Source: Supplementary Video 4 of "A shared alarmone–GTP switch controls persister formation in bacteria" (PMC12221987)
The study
The authors study persisters, rare bacteria that survive a bactericidal antibiotic without being genetically resistant, in Bacillus subtilis. They use antibiotic kill curves, nucleotide measurements and a fluorescent reporter of low GTP in single cells.

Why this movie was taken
It follows individual cells before, during and after exposure to a cell-wall antibiotic. Exponentially growing wild-type cells carrying the PlowGTP-GFP reporter (green, brighter when cellular GTP is low) sit on an agarose pad of growth medium at 37 °C. They first grow without drug, then carbenicillin is applied (10× MIC according to the methods), then penicillinase is added to destroy the drug; the label at top right names the phase. Propidium iodide (magenta) marks dead cells. Grey is phase contrast. Single field, 14 frames about 15 min apart; the printed clock (h:min:s) runs from 00:00:00 to 03:15:03. Scale bar 10 µm. That this is the GFP/propidium iodide version of the experiment is inferred from the magenta signal.

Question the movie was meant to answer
What happens to individual cells, in growth, reporter signal and viability, when the antibiotic is added and later removed?

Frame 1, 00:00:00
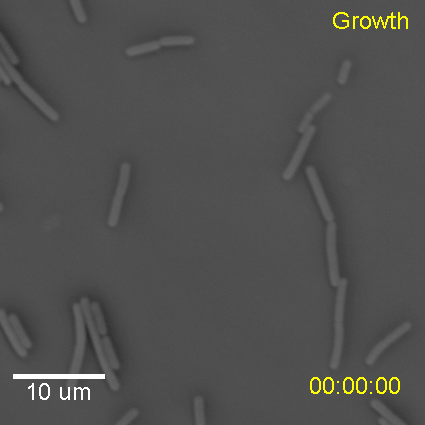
These *Bacillus subtilis* cells are rods held in shape by a thick peptidoglycan wall that resists turgor. In this species, synthases inserted along the cylinder lengthen the rod while autolysins cut old wall to make room; the division machinery then builds a septum, and daughters often stay linked until hydrolases split it. Carbenicillin blocks the penicillin-binding proteins that crosslink new wall, so actively growing cells, which keep cutting and expanding, are generally the most vulnerable. GTP is tied to this growth: it feeds RNA and protein synthesis, and the alarmone (p)ppGpp lowers it by inhibiting its production. The experiment asks whether a cell's GTP state, read by PlowGTP-GFP, goes with dying, surviving or regrowing once penicillinase destroys the drug.

At the drug-free start, the population looks healthy and proliferative. Smooth, intact rods lie singly, side by side or end to end, and constrictions between joined cells mark recent or nearly finished divisions. Lengths run from about 2.5 to 7 µm, as expected of cells at different cycle stages. No cell shows detectable reporter signal, consistent with GTP being high throughout, and none takes up propidium iodide, so membranes appear intact. One frame cannot show growth rate, and no future persister stands out by reporter signal.

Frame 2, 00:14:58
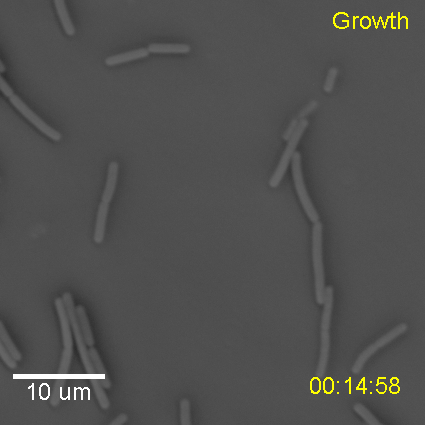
Most cells are in balanced exponential growth, adding new wall along the cylinder while width stays nearly constant. The lone rod lengthens from about 6.9 to 8.8 µm, and several chained cells also gain roughly a quarter, which extrapolates to a doubling time near 40-45 min. The lone rod now bends and narrows slightly at midcell, probably where a septum has formed and its daughters are starting to separate. Elongation also pushes linked cells past one another.

Growth is not uniform, however. The isolated short cell and the two short ones nearest it, each about 2-3 µm, do not measurably elongate, so the earlier reading of a uniformly proliferative population, with short lengths reflecting cycle stage, needs correcting. They may be dormant, damaged or slow, and one interval cannot tell which. They show neither reporter signal nor propidium iodide, so there is no sign of low GTP or a leaky membrane. If wall growth makes carbenicillin lethal, these are cells to watch.

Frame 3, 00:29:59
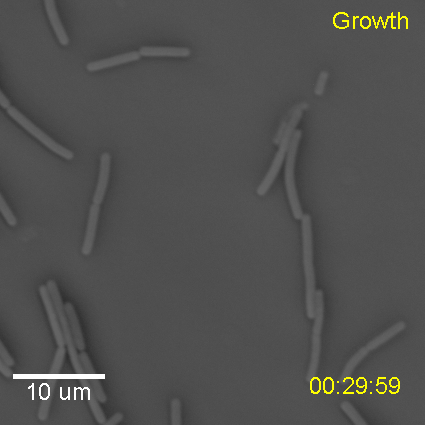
Most cells keep the same growth rate for a second interval, so they are still in balanced exponential growth before any drug arrives. The lone rod lengthens from about 8.9 to 11.2 µm and the free-lying pair gains about a fifth, again near a 45-50 min doubling time, with no obvious change in width. Division keeps pace: the lone rod's midcell notch deepens, a curved rod now shows one too, and the linked cells in the bundle bend more sharply at their junction, probably as autolysins open the septal wall and elongation pushes the daughters apart.

The isolated short cell remains about 2.5 µm, so its arrest now spans two intervals and is unlikely to be measurement error. Its two short neighbours show no clear elongation, although a growing rod now overlaps them. No cell shows reporter or propidium iodide signal. In the arrested cells, a dark reporter does not prove high GTP, because a truly inactive cell might make too little GFP to see.

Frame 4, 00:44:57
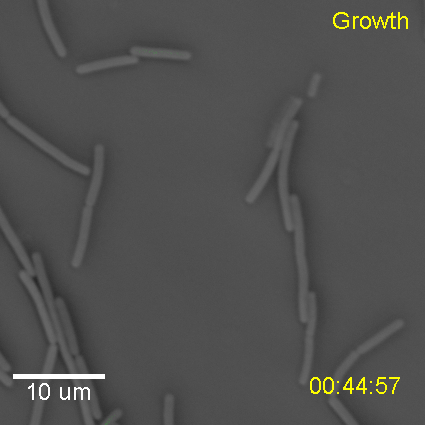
A few cells may be starting to report lower GTP while the population is still growing without drug. PlowGTP-GFP is faintly detectable in one cell of the free-lying pair and in a rod cut off by the lower edge. The signal is barely above background, so the next frame must confirm it. If real, it probably reflects spontaneous variation in GTP rather than a response to carbenicillin, and GTP would have fallen earlier, since GFP must be made and mature. The paired cell still lengthens by about a fifth, much like its dark sister, so any drop has not visibly stopped its growth.

Elsewhere wall synthesis continues: the notched lone rod reaches about 13 µm from about 11. The pair's touching ends now overlap, as do two cells in the long chain, suggesting that autolysins have opened their septa and elongation is pushing the daughters past each other. The isolated short cell stays near 2.5 µm and dark, so arrest and reporter signal do not coincide here. No cell takes up propidium iodide.

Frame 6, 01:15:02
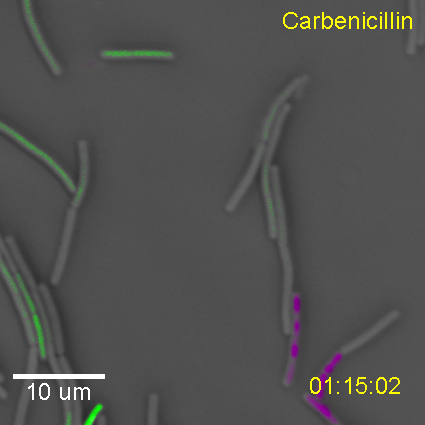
Carbenicillin has begun killing cells, and the survivors differ increasingly in GTP state. By 01:00 two joined cells at the chain's end have taken up propidium iodide, followed by 01:15 by two near the lower edge; all were reporter-dark beforehand. Their discrete patches are probably nucleoids, stained once the membrane failed, and the linked sister of one stays intact, as expected if the septum isolates the compartments.

The isolated short cell dies among the first: a faint patch of propidium iodide lies inside it at 01:00, and by 01:15 only a pale ghost remains. Arrested growth therefore did not protect it, unless it was already damaged before the drug. One of its short neighbours also fades from view.

Both faint PlowGTP-GFP cells were real: each brightens, so their low-GTP signal began before the drug label appeared. The paired cell persists while its dark sister vanishes by 01:15, leaving a faint propidium iodide speck, probably through lysis. By then many other rods report too, suggesting that GTP falls during exposure, though slower dilution of GFP could contribute. Elongation is slowing: the lone rod gains about 15% and then only about 3%, and its two daughters differ in signal.

No bright cell has died, but several dark ones also survive.

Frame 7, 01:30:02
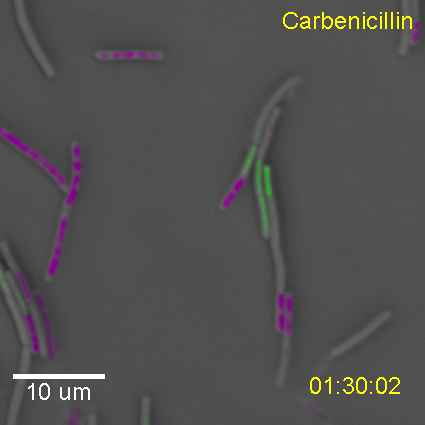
Carbenicillin killing accelerates, and a high PlowGTP-GFP signal does not protect these cells. The bright survivor of the free-lying pair, the bright curved rod touching the lone rod and the brightest cell of the bundle all take up propidium iodide, while the bright rod at the lower edge leaves only a diffuse stain. A faintly reporting bundle cell and a dark one stain as well, and the lone rod's two daughters die alike despite their different signals.

Each of these reporting cells loses GFP as it stains, probably because protein leaks through the failed membrane, not because GTP recovers. The pair survivor also shortens by about a tenth, as expected when turgor collapses. The corpses stay rod-shaped and turn pale instead of bulging, as described for *B. subtilis* under penicillin G (PMC5847170). Earlier corpses fade, probably as their DNA degrades or escapes, so absence of stain no longer proves life. The upper curved rod and the bundle's second-brightest cell lose most of their GFP without staining, so their state is uncertain.

In the chain, death stops sharply partway along one apparent rod whose other half gains reporter signal, revealing a septum between independent fates; a second rod shows the same split, its unreporting half just starting to stain. Several chain neighbours brighten without visible elongation; they may be entering low GTP, but survival remains untested.

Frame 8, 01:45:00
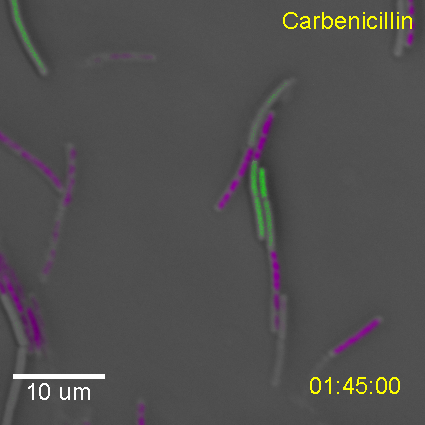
Carbenicillin keeps killing, and the remaining intact cells increasingly report low GTP. In the chain, three adjoining segments brighten or stay bright with PlowGTP-GFP, exclude propidium iodide and barely elongate. Unlike growing cells, they need little new wall, which probably spares them the mismatch between blocked crosslinking and autolysin cutting. That mismatch may not be the only route to death, because in this species penicillin G appears to hold autolysins back too (PMC5847170). Without growth, GFP also dilutes little, but the clear gain in the dimmest segment suggests that it still makes protein, so its GTP is probably reduced rather than exhausted.

The upper curved rod brightens strongly and stays intact, so its earlier dimming was not death. The bundle cell that dimmed alongside it does stain, so GFP loss can precede visible membrane failure.

The dark cell just below these segments and the separate dark rod both stain with propidium iodide. So does the weakly reporting half of the rod whose other half is one of the bright segments. Reporter signal is still no guarantee: the chain's half-rod that gained GFP last time now dies like its sister, so the septum only delayed its loss. Conversely, several dark rods at the edges remain intact. Older corpses lose stain and phase contrast, consistent with leaking contents.

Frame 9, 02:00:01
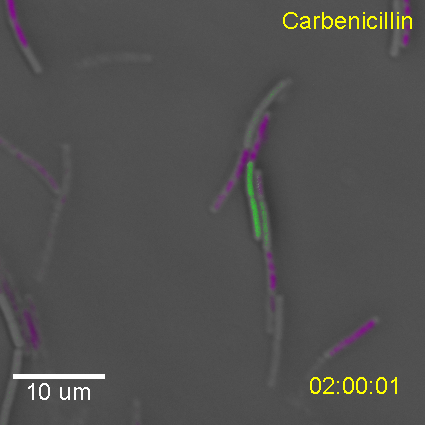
Carbenicillin is still killing cells with strong PlowGTP-GFP signal, so neither low GTP nor slow growth guarantees survival. The brightest short segment of the chain, which had barely elongated, loses its GFP and takes up faint propidium iodide, while the segment joined below it keeps its moderate signal, again showing that septa isolate neighbouring fates. This weakens my suggestion that minimal elongation spared all three segments; slow autolysin damage may still accumulate. The upper curved rod also loses GFP and stains along most of its visible length, so its recovery was temporary. Its unstained end has lost GFP as well, so it may be a DNA-poor end or a separate damaged compartment.

The other bright segment gains GFP without lengthening, and a faint dip suggests two cells separated by a septum. They probably still make protein under low GTP. Several dark edge rods also remain intact by phase and exclude dye. Older corpses lose more stain, probably as DNA degrades or leaks.

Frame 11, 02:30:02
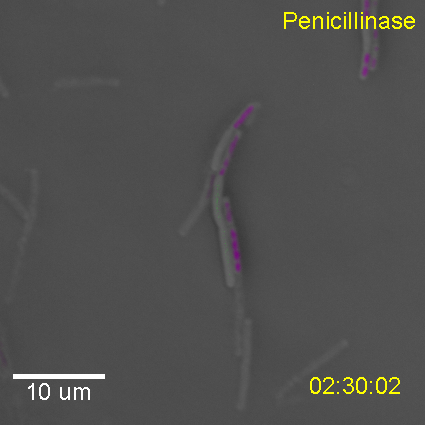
Two linked cells that strongly reported low GTP have outlived carbenicillin exposure and are probably resuming growth as penicillinase destroys the drug. Together they lengthen from about 8.6 to 9.6 µm by 02:15, still under the drug label, then to about 12 µm, and exclude propidium iodide. A bend at their junction supports the septum inferred earlier. Collapsing corpses should shorten, so restored wall synthesis fits better.

Yet their PlowGTP-GFP, at its brightest at 02:15, nearly vanishes by 02:30. Rising GTP would stop new GFP production, but this growth dilutes existing protein by only about a fifth. An unstained cell in the chain's uppermost rod loses its weaker signal in the same step without clearly lengthening. Changed imaging after treatment, protein degradation or leakage without staining must therefore contribute, and the drop cannot be read as GTP recovery. Regrowth needs confirmation.

Their moderately reporting neighbour stains by 02:30, whether just before or after drug removal, so signal alone did not ensure survival. By 02:15 carbenicillin had also killed a dark or nearly dark rod at each of two field edges, and the outer half of the chain's uppermost rod, whose other half is the unstained cell.

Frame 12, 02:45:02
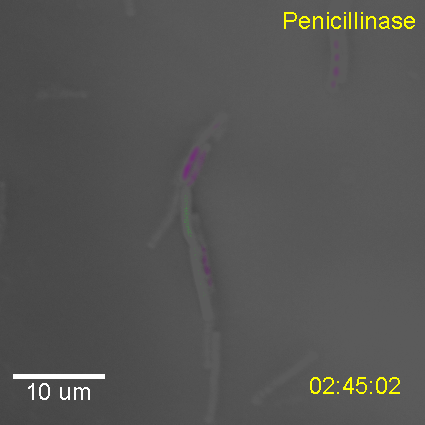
Regrowth is now better supported, and it is uneven: one linked survivor rebuilds its wall while its sister lags and still carries PlowGTP-GFP. The lower cell, now with only traces of reporter, lengthens from about 7 to nearly 9 µm, close to its pre-drug rate, and excludes propidium iodide. Penicillinase has probably lowered carbenicillin enough to restore crosslinking, with GTP high enough to fuel growth. The upper cell gains only about a tenth, and its signal becomes clearer. It may be slower to leave the low-GTP state, or simply retain old GFP because it dilutes less. Because its signal had seemed almost gone, part of the fading noted at 02:30 was probably imaging, not GTP recovery.

Removing the drug does not rescue every intact cell. The unstained half of the chain's uppermost rod now stains strongly, probably from wall damage already beyond repair or residual drug, while its earlier-dead half loses stain. Intact membranes at drug removal therefore did not establish survival.

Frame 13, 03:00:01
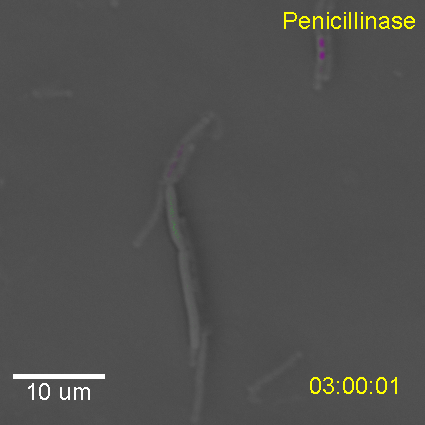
Both linked survivors are now growing, so recovery has spread from the lower cell to its sister. The lower cell lengthens from just under 9 to nearly 11 µm, which extrapolates to a doubling time near 50 min, much as before the drug. Restored crosslinking probably lets it expand safely again, and its far end slides past a dead rod's tip. The upper cell gains more clearly than before, from about 6 to 7 µm, but remains slower. Both exclude propidium iodide, and the notch at their junction is sharper, probably as the old septum is split; neither shows a clear new division.

The upper cell keeps faint, patchy PlowGTP-GFP. Because stable GFP can outlast the state that induced it, this cell may already be recovering GTP while diluting old protein.

No other visible cell regrows. The corpse beside the pair loses its stain and the latest casualty, in the chain's uppermost rod, fades sharply, probably as DNA degrades or escapes.

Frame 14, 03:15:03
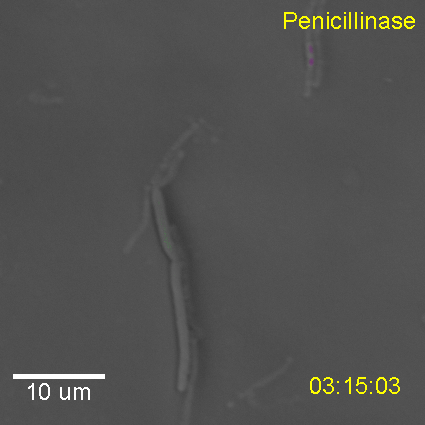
The two linked survivors are now clearly growing out, rebuilding wall at different rates. The lower cell lengthens from just under 11 to about 14 µm, doubling since 02:30 with no visible constriction, and pushes further along the dead rod. Elongation has therefore recovered before visible division; septa may be hidden, or division machinery may still be recovering from carbenicillin. The upper cell grows from about 7 to 8 µm, much the same gain as in the last interval and still behind. Both exclude propidium iodide.

The upper cell's PlowGTP-GFP fades to a trace, consistent with rising GTP halting new synthesis while growth dilutes old protein, although a signal this near background cannot show timing.

No other visible cell regrows. Corpses lose stain and turn thin and granular, probably as autolysins and nucleases dismantle them. Both survivors reported low GTP strongly during exposure, but so did many casualties, and two sisters are nearly one sample: here low GTP accompanies survival without guaranteeing it.

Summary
*B. subtilis* must keep cutting and crosslinking its wall to elongate under turgor. Carbenicillin blocks the crosslinking, and GTP supply helps set how fast a cell grows. Before drug (00:00-00:45), most rods grew with a doubling time near 45 min, though a few short cells did not elongate. PlowGTP-GFP appeared faintly in two cells by 00:45. Under carbenicillin, propidium iodide entered the first cells by 01:00, one of them an arrested short cell; elongation slowed, and more cells brightened, consistent with falling GTP. Death spread between 01:15 and 02:30 through dark and bright cells alike, often stopping for a time at probable septa, and one more intact cell stained at 02:45, after the drug was being destroyed. Dying cells lost GFP, probably through leaky membranes. Two linked, strongly reporting cells stayed intact. They may have begun elongating by 02:15 and clearly regrew after penicillinase: from 02:30 to 03:15 the lower doubled from about 7 to 14 µm, while the upper lagged but reached about 8 µm. Their reporter faded, and the corpses thinned and lost stain.

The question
The movie answers this partly. It clearly shows individual fates: drug-free growth (00:00-00:45), widespread killing with a rising reporter in many intact cells (01:00-02:15), and regrowth of two neighbours after drug removal (02:30-03:15). Both regrowing cells reported low GTP strongly at 01:45, so low GTP accompanied survival. It did not guarantee it, because other bright cells died at 01:30, 02:00 and 02:30. Two linked sisters in one field cannot establish that low GTP causes survival or raises its odds. Reporter fading at 02:30 is also ambiguous: a cell that did not elongate, and died by 02:45, lost its signal in the same step, so the drop there is not by itself a sign of GTP recovery. Cells that left the field have unknown fates.

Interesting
The survivors' probable parent rod was elongating and reporter-dark at 00:44:57, so this lineage apparently entered low GTP around or during exposure. The rod's other half reported only weakly and died between 01:30 and 01:45. Wall stress could trigger (p)ppGpp synthesis; in *B. subtilis* the wall-sensing WalKR system controls one of the small synthetases (PMC10117726). Confidence is moderate for the timing, low for the mechanism. Imaging mutants lacking individual (p)ppGpp synthetases, with a constitutive fluorophore to correct for dilution, would test it.

The isolated 2.5 µm cell stayed arrested and dark before drug, yet was among the first to take up propidium iodide, faintly at 01:00, and was a pale ghost by 01:15. Arrest alone did not protect it, or the cell was already damaged. The arrest and death are well supported, their cause is not. A membrane-potential dye before treatment, plus drug-free controls, would help.

The lower survivor doubled its length with no visible constriction, while its sister recovered more slowly. Division may restart after elongation, and sisters may differ in GTP or wall damage. I am confident of unequal growth, unsure of delayed division because septa can be invisible. FtsZ imaging, membrane dye and fluorescent D-amino acids over longer recovery would distinguish these.

